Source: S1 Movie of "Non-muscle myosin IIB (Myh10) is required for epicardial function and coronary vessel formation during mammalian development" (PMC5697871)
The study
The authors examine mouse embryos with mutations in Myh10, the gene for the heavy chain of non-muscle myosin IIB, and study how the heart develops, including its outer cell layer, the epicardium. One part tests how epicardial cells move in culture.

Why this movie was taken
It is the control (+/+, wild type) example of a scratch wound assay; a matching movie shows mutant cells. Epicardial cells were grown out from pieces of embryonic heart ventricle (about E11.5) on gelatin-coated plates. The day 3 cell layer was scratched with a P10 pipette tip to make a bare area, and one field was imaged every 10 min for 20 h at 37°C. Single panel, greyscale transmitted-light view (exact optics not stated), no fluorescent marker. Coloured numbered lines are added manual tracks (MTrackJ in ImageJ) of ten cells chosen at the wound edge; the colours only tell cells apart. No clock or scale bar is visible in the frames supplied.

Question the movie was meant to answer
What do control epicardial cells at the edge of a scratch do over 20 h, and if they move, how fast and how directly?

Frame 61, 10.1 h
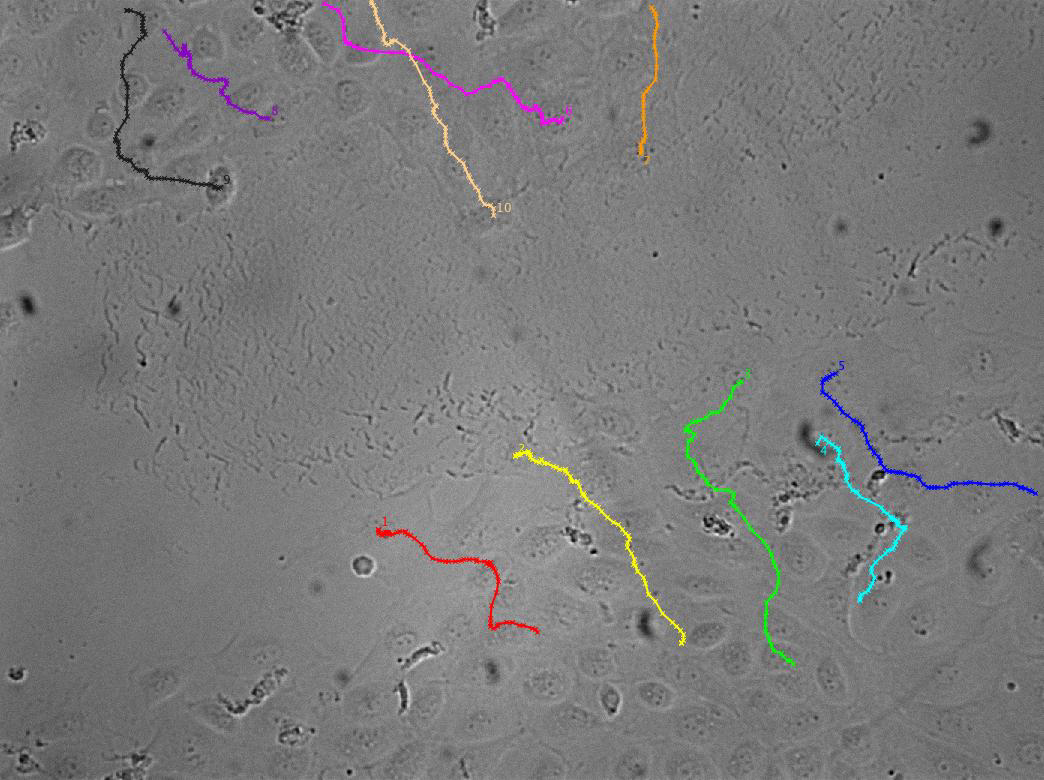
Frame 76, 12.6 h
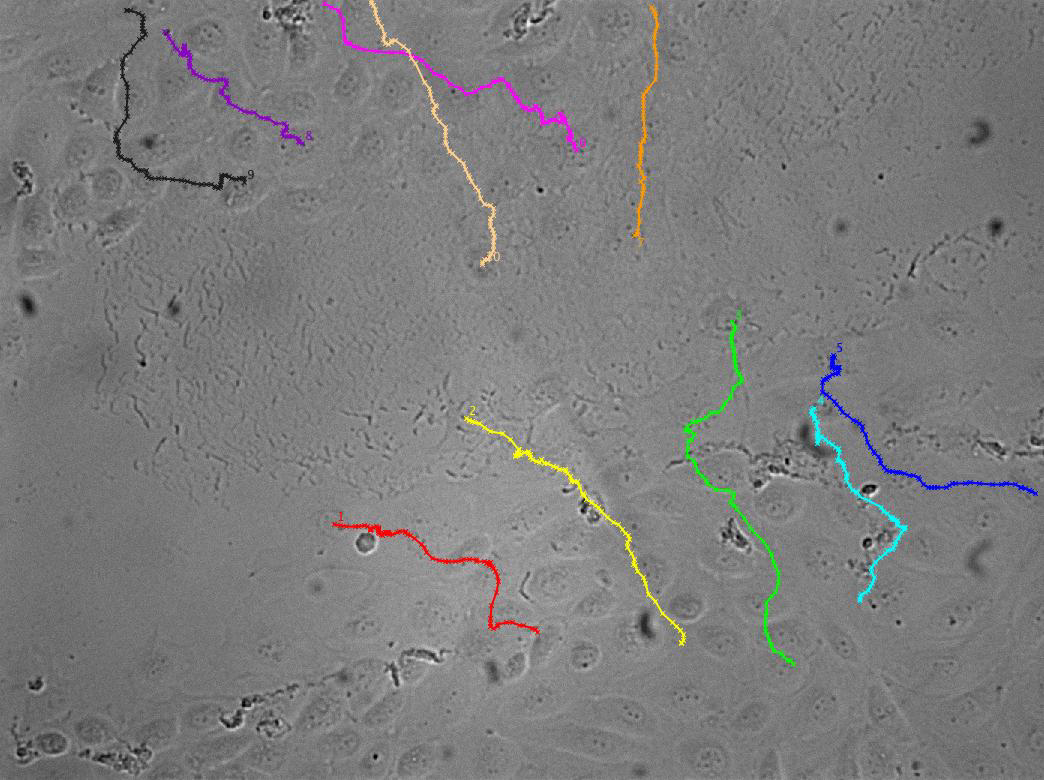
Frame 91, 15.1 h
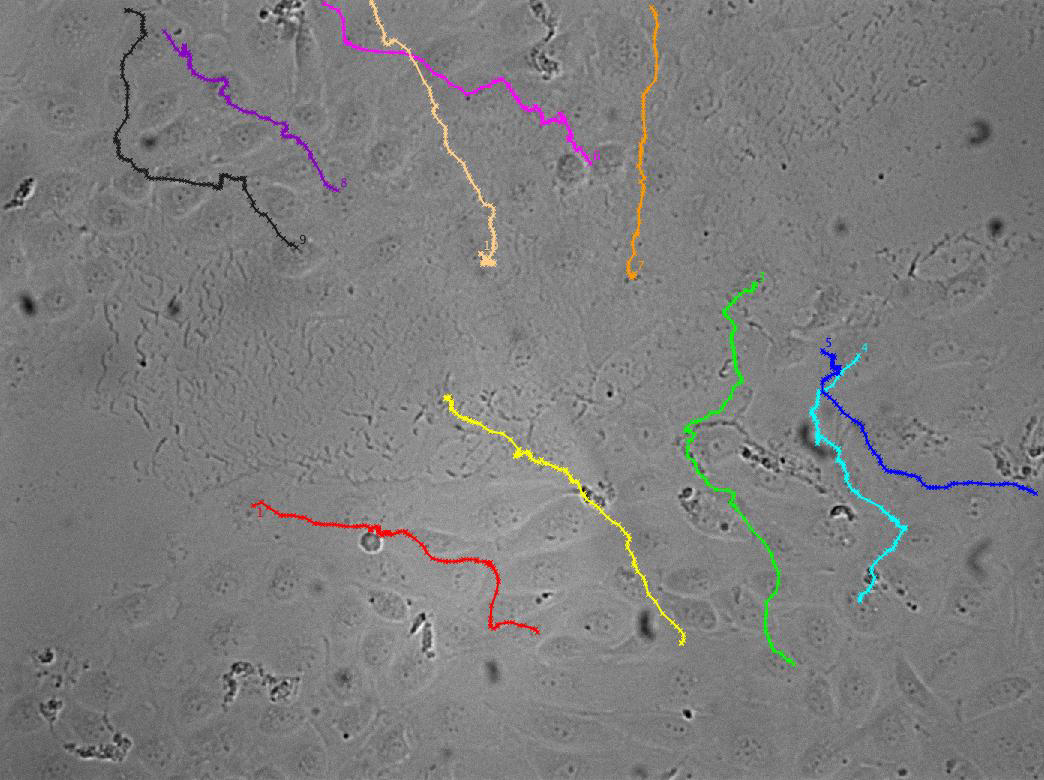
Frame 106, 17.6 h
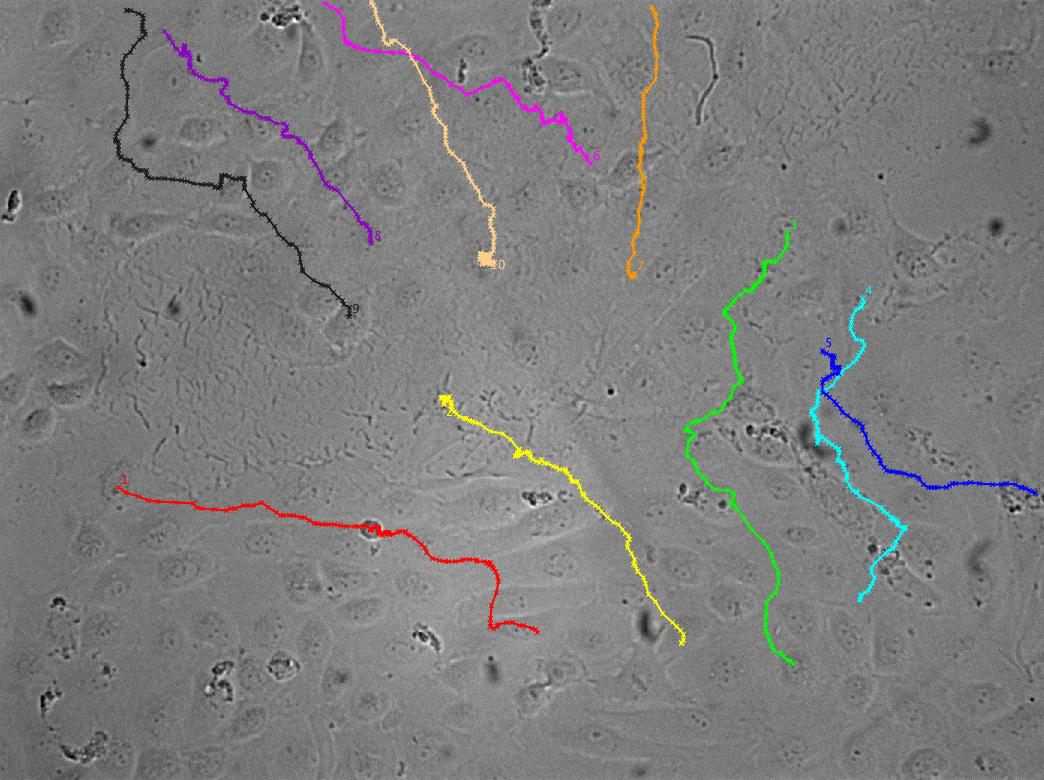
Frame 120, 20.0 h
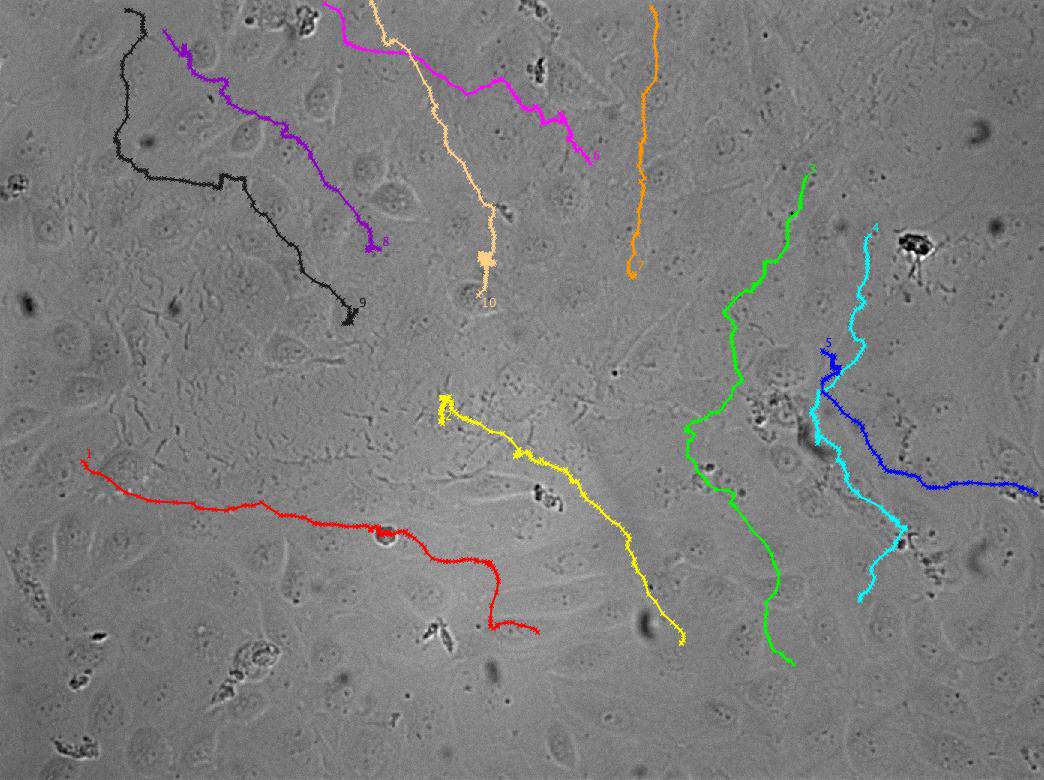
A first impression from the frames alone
Cell 4 turns and overtakes cell 5 around the time cell 5 rounds up and divides. Seen: cell 4 had crept behind cell 5 for hours. Cell 5's track stops at about 13.1 h, the cell rounds at about 13.8 h and daughters are present by 14.1 h. Between 13.6 and 14.8 h cell 4 turns obliquely, crosses the end of cell 5's path, and later travels on toward the opposing side. Inference: mitotic rounding may free substrate or reduce the junctional restraint on a neighbour, handing over the leader role. This would link division to steering at the front, not just to cell number. Coincidence, or a manual track that moved onto a cell 5 daughter, must be excluded.

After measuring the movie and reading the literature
Neighbour follows, not overtakes, a dividing leader cell
In the one case seen, when a front-row heart-surface cell rounded up and divided in a scratch wound, the cell behind it sped up and slanted into the space left behind but stayed behind one of the two daughters; the apparent overtaking arises because the dividing cell's drawn track simply ends.

Two limits come first. This is one division with one tracked neighbour, and cause was not tested. The chance test that could be run went against special steering.

The event itself is real. In the control scratch wound, front cell 5 stops advancing at frame 80, contracts at 81-82, is fully retracted by 84 and is two daughters at 85. Drift is below one pixel. Cell 4, just behind, has its own granular body beside both daughters in frames 82-95, so its track did not jump to a daughter.

Cell 4 does change course. From frames 68-76 to 81-88 its heading swings from 15 degrees left to 49 degrees right of straight up, and its speed rises from 2.3 to 6.2 px per frame. A smaller drift began at 76-77, before clear contraction. The main swing points to the side that cell 5 had emptied. Moving into freed space fits, but is inferred.

Overtaking is not supported. Cell 5's drawing ends before division, so cell 4 passes only a line that no longer follows a cell. The upper daughter, linked by eye frame by frame, is ahead throughout frames 91-103, and its likely continuation stays ahead to 116. The lower daughter is roughly level with cell 4 at 96-104; whether cell 4 later passes it is open. Thus 1 of 2 daughters keeps the lead.

The turn is ordinary in size: 57th percentile of pooled windows, with the speed gain at the 92nd; 54% of random one-hour blocks hold as large a turn. In the mutant movie, of five track/division pairs, two sped up strongly, one slowed strongly and none turned above the 90th percentile. Contact was not certain in all pairs; windows overlap and tracks are manual, so percentiles are descriptive.

Cell 4 reached cell 5 partly because cell 5 had slowed from 4.4 to 1-2 px per frame. This is not a general pre-mitotic stall: cell 6, the other tracked divider here, did not show it, and non-dividing cells also have slow spells. The boundary behind cell 5 was already advancing before rounding.

The source paper reports only mean speed and persistence; Fig 9C shows the crossing tracks without comment. Rounding and respreading are known, as is a cell-cycle link to leader identity in neural crest.

Verdict: a true turn and speed-up, not shown to exceed chance; leader handover not supported; overtaking an annotation artefact.

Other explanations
1. Leader handover triggered by mitosis (first reader's idea): about 5%. For: timing. Against: 1 of 2 daughters stays ahead; ordinary turn; no clear repeat in S2. The other daughter may fall behind cell 4.
2. Coincidence with normal wandering: about 45% for the turn. For: 57th percentile; comparable or larger swings by cell 4 at frames 62-65 and 91-94; mixed signs in S2. Against: the main change falls within 1-2 frames of contraction and points to the vacated side.
3. Loss of junctional restraint, not free space: untestable in transmitted light without junction or force readout.
4. Track moved onto a daughter: excluded by separately visible bodies, frames 82-95.
5. Stage drift: excluded at the checked frames.

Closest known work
Nearest opened: PMC7614879 (passages): cells round, keep retraction fibres, and daughters respread over the mother's footprint. Same: rounding and respreading. Differs: the passages read treat the dividing cell, not a neighbour entering its space.
PMC9129880 (passages): zebrafish trunk neural crest; leader identity tied to Notch and cell cycle, with overtaking when Notch is disturbed. Differs: chains in vivo, not neighbour turning at leader mitosis.
PMC13404738 (preprint, passages): mouse epicardial MEC1 gap closure driven by growth-related compression, with intercalation and no oriented division. Differs: tissue scale.
PMC4696517 (abstract only): MDCK cells round against confinement; daughters return to it.
Left as new: at most one neighbour's brief speed-up and slant at a front cell's mitosis in mouse epicardium, not shown to exceed chance. No paper aligning the two was found; the searches cover only titles and abstracts of open papers.

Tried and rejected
A pre-mitotic stall as a general feature: 1 of 2 tracked dividers in this movie, so dropped from the claim. An automatic rounding detector gave 771 control candidates, mostly debris; divisions were found by eye. The orange control track near the cell 6 division gave an impossible 21 px/frame from interpolation over a gap and was rejected. An automatic front readout was too noisy. Extraction of the mutant dark-blue, crimson and lime tracks was gappy (73, 92 and 44 of 120 frames). Black and peach tracks were not extracted. Speeds are in px/frame as the movie has no scale.

